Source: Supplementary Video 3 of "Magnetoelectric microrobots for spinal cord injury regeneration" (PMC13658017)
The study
The authors make "NPCbots", human iPSC-derived neural progenitor cells carrying magnetoelectric nanoparticles (cobalt ferrite core, barium titanate shell) on their surface. They test whether these can be steered and stimulated with magnetic fields, in dishes and in zebrafish and mouse models of spinal cord injury.

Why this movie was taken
It is part of the in vitro test of magnetic handling, before work inside zebrafish larvae. Multiple NPCbots in phosphate-buffered saline are filmed by fluorescence microscopy in a single panel. Green is a live-cell dye labelling the NPCbots; the nanoparticles are not separately labelled. A yellow arrow at the right, printed "Magnetic field", points up in the first frame and down in the last. The methods describe rotating fields for tests in saline, but the field strength and frequency for this movie are not stated. No clock is printed; frame interval and playback speed are not given, and many frames are duplicates. Scale bar 20 µm.

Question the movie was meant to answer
How do multiple NPCbots in fluid behave when a magnetic field is applied and its indicated direction changes?

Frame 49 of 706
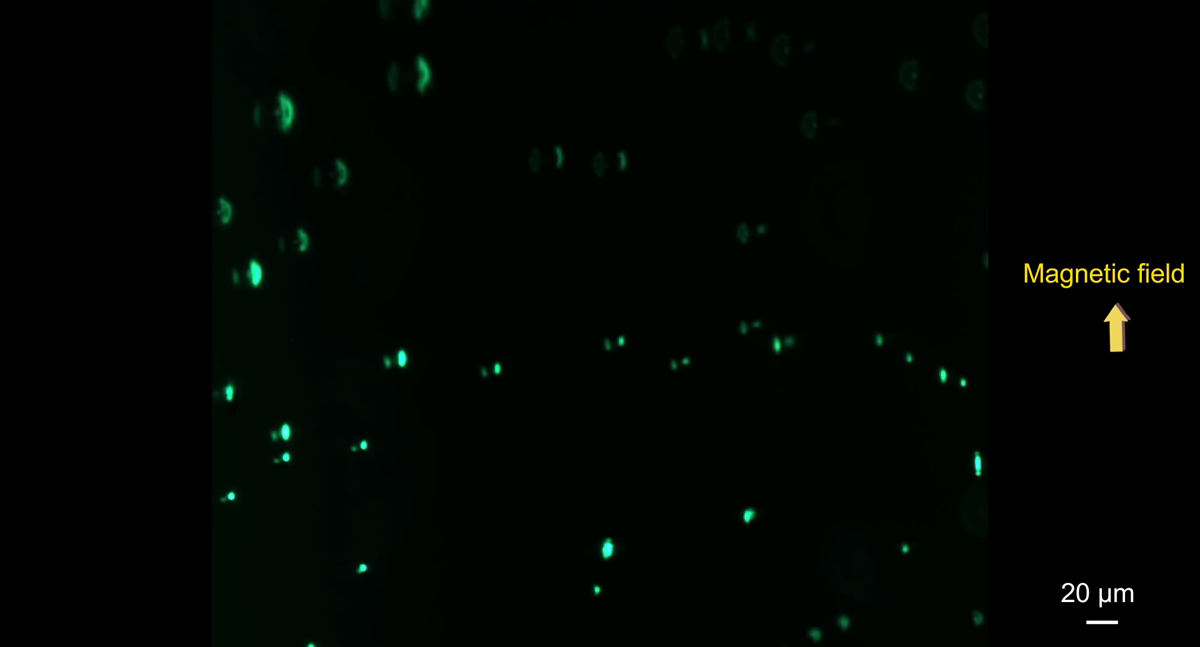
Each NPCbot is a living human neural progenitor wearing magnetoelectric particles on its membrane, so the cell is cargo and the cobalt ferrite cores are the magnetic handle. The cell does not swim or sense the field as a cue: the magnet pulls or twists the particles, and their attachment passes that load to the membrane while saline drag resists. In general, a field gradient pulls such particles, whereas a uniform rotating field mainly spins them and needs a nearby surface to turn spin into rolling. The barium titanate shell can convert magnetically induced strain into electrical polarization, but nothing here reports that. The test is whether many NPCbots travel together and reverse when the indicated field does.

At this moment the NPCbots are dispersed, mostly apart from one another, and their retained live-cell dye suggests intact, viable cells. A few larger or elongated signals are possibly small clusters. Sharp spots in the lower half and broad, faint crescents in the upper half suggest cells lying at different depths or a tilted focal plane; the crescents and paired ghosts are probably optical, so they reveal neither cell shape nor cell number. The arrow already points up, so there is no field-free baseline, and one frame cannot show movement.

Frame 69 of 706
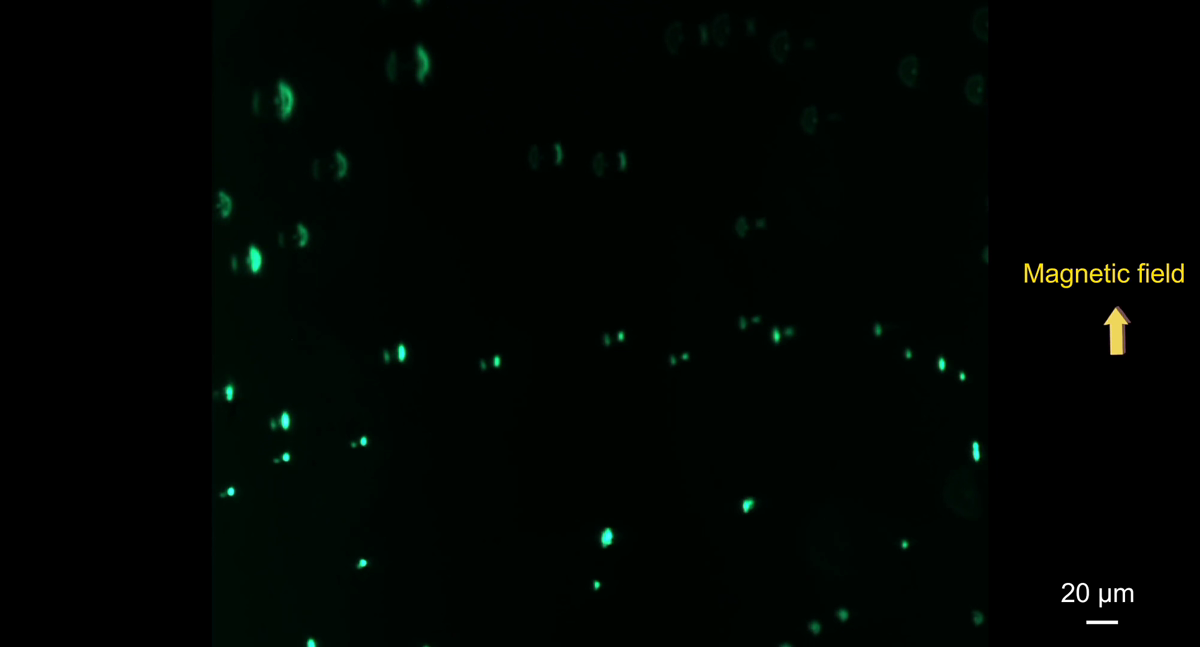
The NPCbots are now travelling, and most advance in the arrow's direction, but each at its own rate. Many of the large, bright ones move about 7-8 µm, the smaller ones commonly 2-4 µm, and a few hardly move even beside moving neighbours. This spread rules out stage drift and argues against uniform flow as the whole explanation. It fits magnetic loading that differs between cells: a bigger cell or small cluster probably carries more cobalt ferrite, and its driving force outgrows its drag, while the stationary ones may be stuck to the dish or poorly coated.

Travel keeps a steady heading with little sideways motion, which suits a gradient pull but equally rolling along a surface, as no spin can be resolved. Background flow remains possible until the field reverses. The smallest spots measure only about 4-5 µm. The single NPCbot in the study's companion saline film is about 4.5 µm across by its own scale bar, so these are probably single cells rather than fragments, and the larger, elongated signals are probably clusters of two or more.

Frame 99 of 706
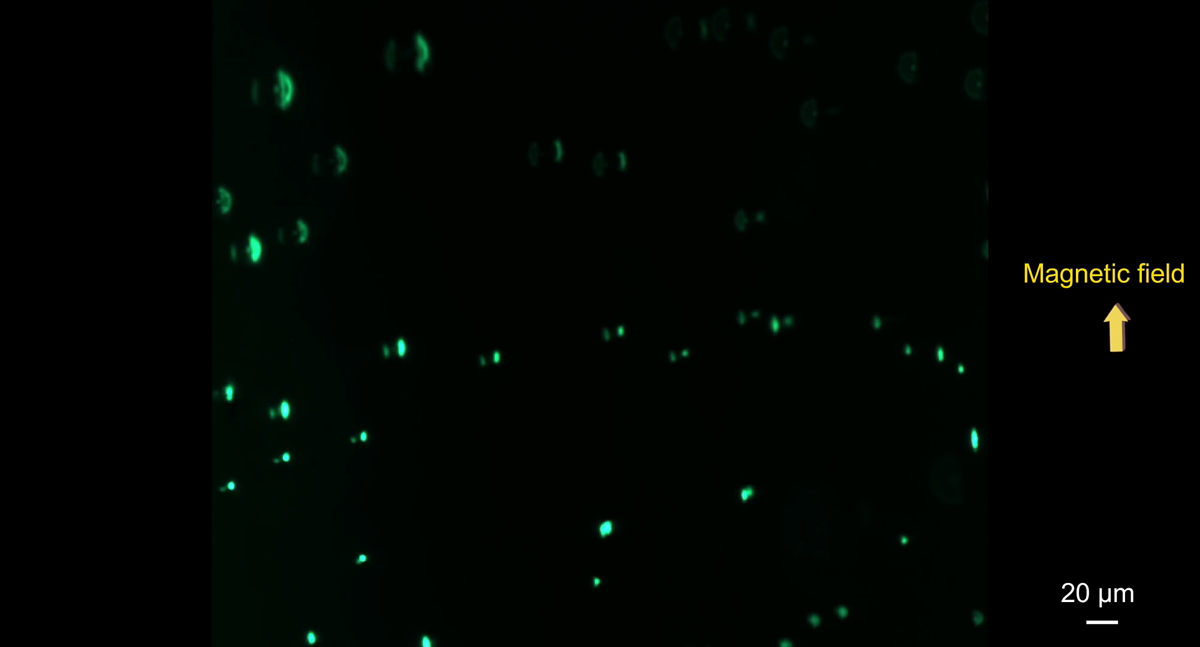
The NPCbots keep travelling in the arrow's direction at persistently unequal rates: several large, bright ones gain about 7 µm, many smaller ones 2-4 µm, and a few stay put. One mover draws away from a stationary cell behind it, widening their separation from about 23 to 31 µm, so local flow alone cannot easily explain both. Magnetic loading, adhesion and depth probably set each cell's mobility. The picture refreshes in regular steps, two in this interval as in the last, and the tracked mover gains about 8 µm in each, so its drive is steady rather than building up.

A few bright clusters also change outline as they advance. One near the right edge goes from two-lobed to a single spindle, which suggests turning, so torque and rolling become somewhat more plausible, though a focus change could look similar. Two very faint, defocused bodies move obliquely, with a sideways component that most sharp cells lack; they may lie in a different fluid layer, leaving a weak background current possible. The field arrow has not reversed, so the decisive test is still to come.

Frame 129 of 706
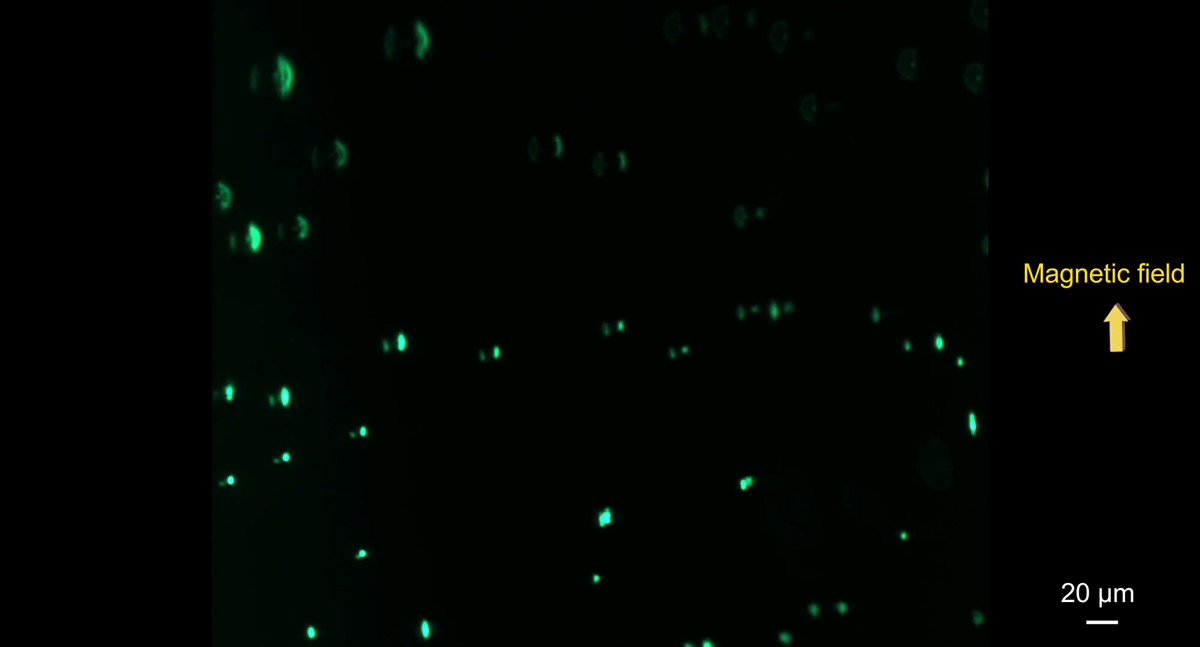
Each NPCbot seems to have a fairly stable mobility of its own: the large bright ones again gain about 7-10 µm in the arrow's direction, many smaller ones 2-4 µm, and the same stuck cells stay put. The bright mover followed earlier is now about 38 µm from the stationary cell behind it. That persistence suggests fixed differences in nanoparticle load, cluster size or adhesion rather than passing eddies, though a steady flow could still contribute.

One blurred cell in the upper half also holds its position while blurred neighbours advance. It is probably attached to a surface, which favours a tilted focal plane over free suspension there. Another NPCbot draws level with a slower neighbour without visibly joining it, so any magnetic attraction between them is weak at that spacing. More NPCbots enter from the trailing edge.

One very faint body still drifts obliquely, perhaps in another fluid layer. Nothing yet separates pulling from rolling.

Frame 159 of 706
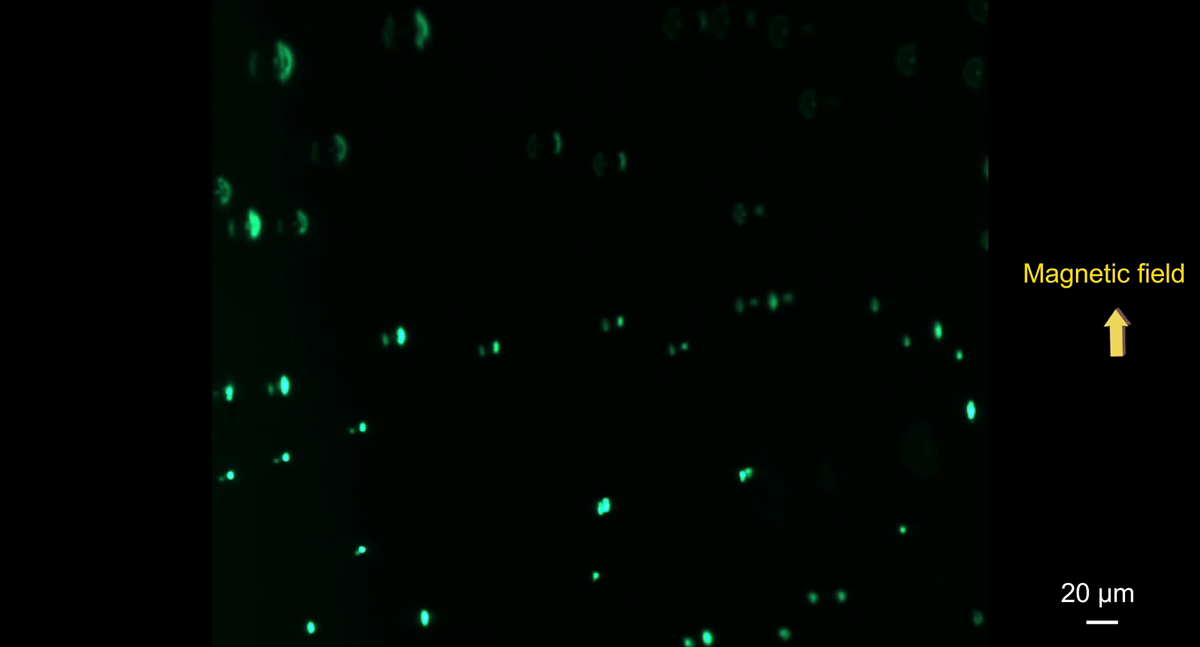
The NPCbots keep their individual mobilities under the unchanged field: the fast ones advance about 6-9 µm in the arrow's direction, many small ones 1-4 µm, and the stuck ones stay fixed. The tracked pair is now about 45 µm apart, extending the same trend.

Size alone does not set mobility, though. Two elongated NPCbots of similar size and brightness in the left half advance about 7 and 3.5 µm, so uneven cobalt ferrite loading or surface friction probably matters too.

The spindle-shaped cluster near the right edge shortens into an oval as it travels, after its earlier change from two lobes to a spindle. The large cluster near the centre also becomes more clearly two-lobed. Repeated reorientation makes tumbling or rolling somewhat more plausible, although focus changes remain possible.

A very faint, defocused body again moves obliquely, by roughly 13 µm, outpacing the sharp NPCbots. It is probably drifting in another fluid layer, so a residual current still cannot be excluded.

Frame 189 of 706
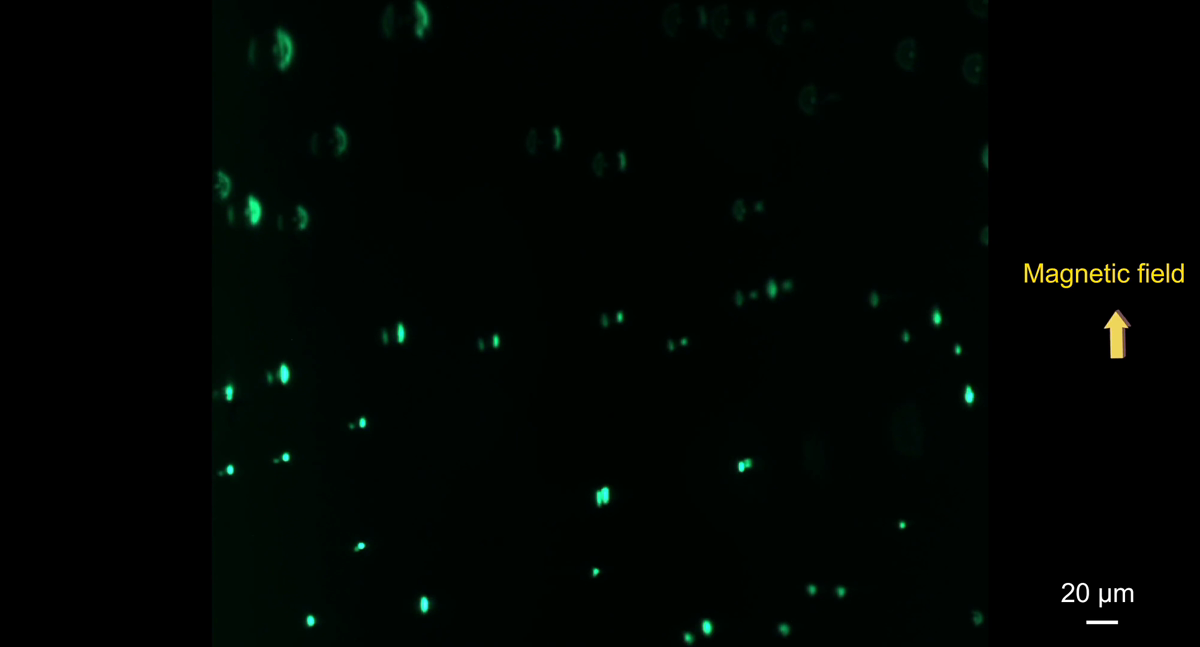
The NPCbots are still being carried in the arrow's direction, with no sign of a common slowdown: large bright ones and brightly blurred ones gain about 7-9 µm, many small ones 3-4 µm, and the same stuck cells hold still. The tracked pair is now about 53 µm apart.

One elongated NPCbot left of centre advances only about 2 µm, less than its earlier 3.5 µm, while a smaller neighbour covers about 4 µm. So mobility is less fixed per cell than I suggested; intermittent surface contact could brake a cell without changing its nanoparticle load. This cell's outline also narrows, and the central cluster now shows two lobes side by side, consistent with turning or a small focus change.

Two very faint bodies on the right drift obliquely in parallel, each by roughly 14 µm. Such matched motion hints at a shared current in another fluid layer, probably not cell-specific magnetic loading. Reversal remains the key test.

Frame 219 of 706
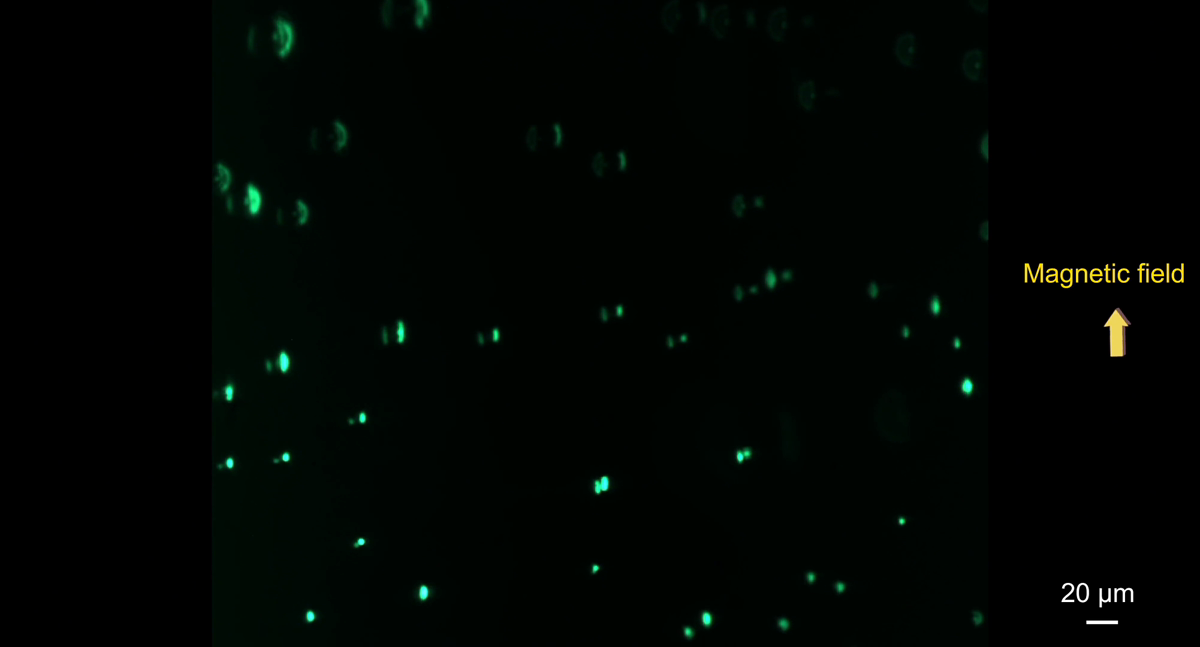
The NPCbots are still driven in the arrow's direction, and the spread between them now looks set less by size than by what each carries or touches. Two small, similarly bright neighbours near the trailing edge advance about 8 and 3 µm, although they sit side by side in much the same fluid. Unequal cobalt ferrite loading or surface drag probably separates them. Large bright NPCbots gain about 6-8 µm, the stuck cells hold, and the tracked pair is now about 60 µm apart.

The elongated NPCbot left of centre is starting to stretch. Its trailing end has stopped while its leading end creeps on by about 1 µm, so the body lengthens from roughly 13 to 14 µm along the field. This fits a two-cell cluster whose rear cell has gripped the surface while its front cell is still driven, rather than one cell braking as a whole.

The two faint, oblique bodies now differ, at roughly 20 and 13 µm, so my matched-current reading weakens; sheared flow across depths or different magnetic loads could both explain them.

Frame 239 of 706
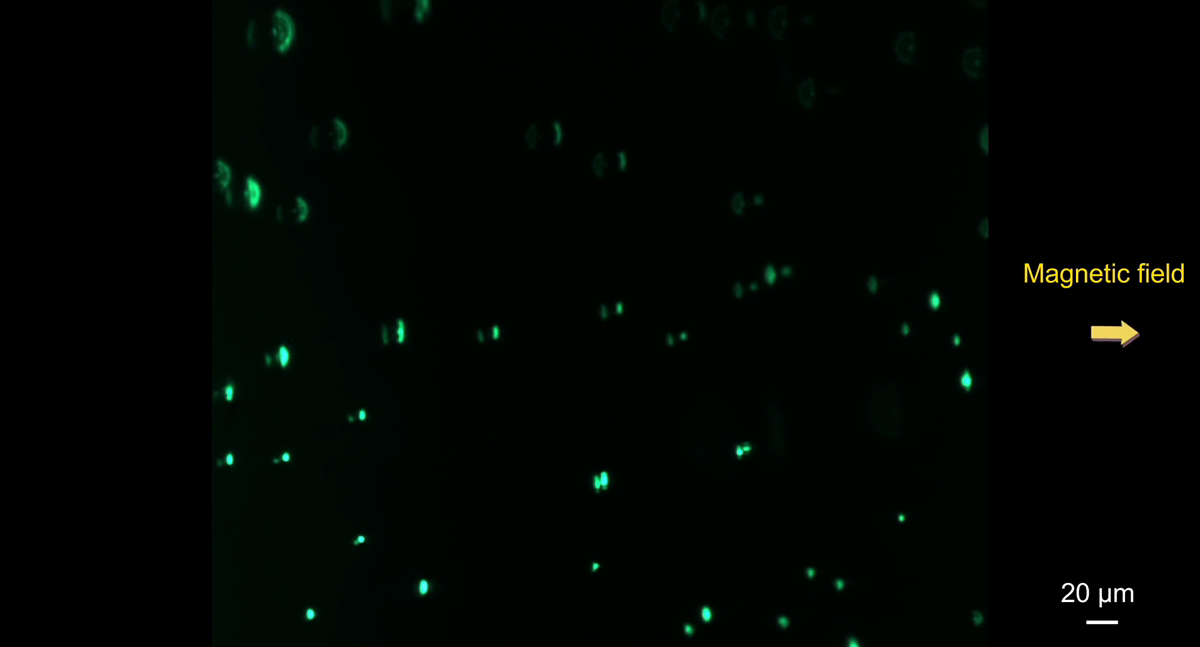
The NPCbots have made one more advance along the original heading, and the field arrow has only now turned a quarter-turn to the side. The fast ones gain about 4-5 µm, many small ones 1-2 µm, and the stuck cells hold; the tracked pair is now about 66 µm apart. The elongated NPCbot left of centre keeps its rear end fixed while its front end edges forward, so it is now about 15 µm long and still stretching along the field. Another bright NPCbot enters from the trailing edge. All of this movement precedes the turn: the cells look identical just before and after it because the same image is held, so their response has not yet been sampled and a delay cannot be inferred.

I had expected a direct reversal, but this sideways step is also a useful test. Magnetically pulled or rolling cells should swing toward the new heading, whereas cells carried by flow should keep going. The two faint bodies still drift obliquely, about 5 and 8 µm, with a sideways component opposite to the new arrow, so that drift cannot be mistaken for turning.

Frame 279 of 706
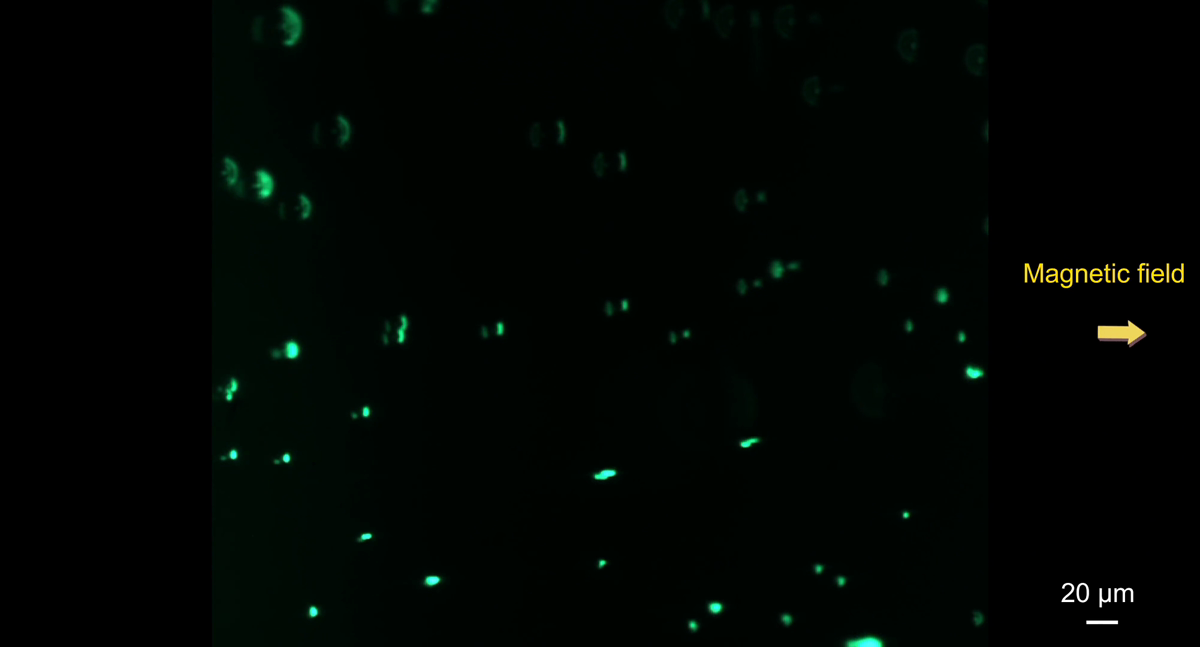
The NPCbots respond to the quarter-turn in two ways: several elongated ones first swing their long axis onto the new field direction, then the mobile population veers toward it. In the central cluster, two lobes that stood upright side by side lie down end to end between one image and the next, turning a 12 by 9 µm body into one of about 15 by 6 µm, as if each lobe pivoted in place. Its neighbours still take a full step along the old heading in that image; sideways travel appears in the next. Fast ones end about 5 µm sideways and 4 µm forward. The forward step may be residual motion or labelling offset, so a true lag is uncertain.

Magnetic torque on their cobalt ferrite probably does the aligning, which corrects my earlier preference for free tumbling; translation still needs a gradient or rolling. The NPCbot left of centre, now about 17 µm long with its rear end fixed, kinks in the middle as its front part shifts sideways. A bright body at the left edge that never moved on the first heading opens into two, its upper cell shifting about 3 µm while the lower stays. Both are probably loosely joined cells with one partner gripping the surface, so some stuck bodies held a mobile cell.

The faint bodies drift obliquely about 28 and 16 µm, partly against the arrow, so their probable current cannot explain the sharp cells' turn.

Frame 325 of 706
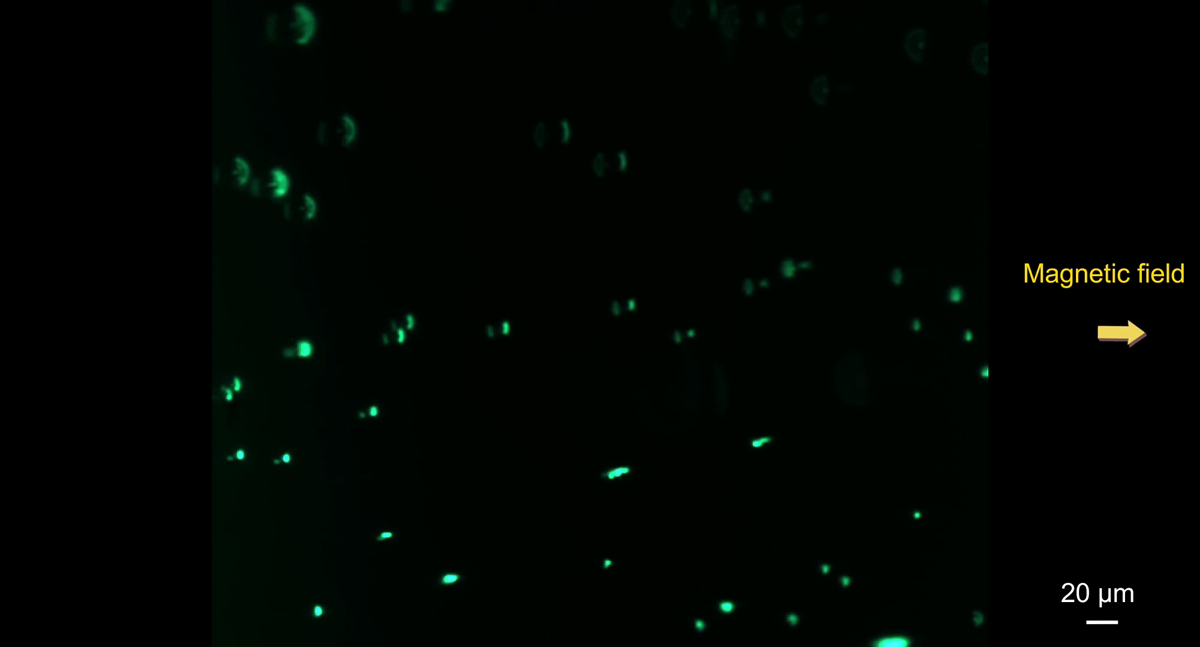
The mobile NPCbots now travel almost purely along the new field direction, with only about 1 µm of the old heading left, so flow along that heading was not driving them. Elongated clusters keep their long axes near the arrow and move about 8 µm, while the large cluster at the lower edge gains about 16 µm. Small bright NPCbots in the left part of the field still differ, at about 12 and 3.5 µm, and the stuck cells hold. Unequal mobility thus survives the turn, as expected if cobalt ferrite load and adhesion set it.

The stretched NPCbot left of centre comes apart: its upper lobe moves about 4 µm while the lower stays, opening a gap. That confirms two loosely joined cells, one probably gripping the surface, pulled apart once the field turned across their shared axis. The pair at the left edge separates similarly, by about 2 µm.

The faint bodies drift against the arrow, roughly 13-16 µm, so a separate current or out-of-focus layer remains likely. Pulling and rolling remain unresolved.

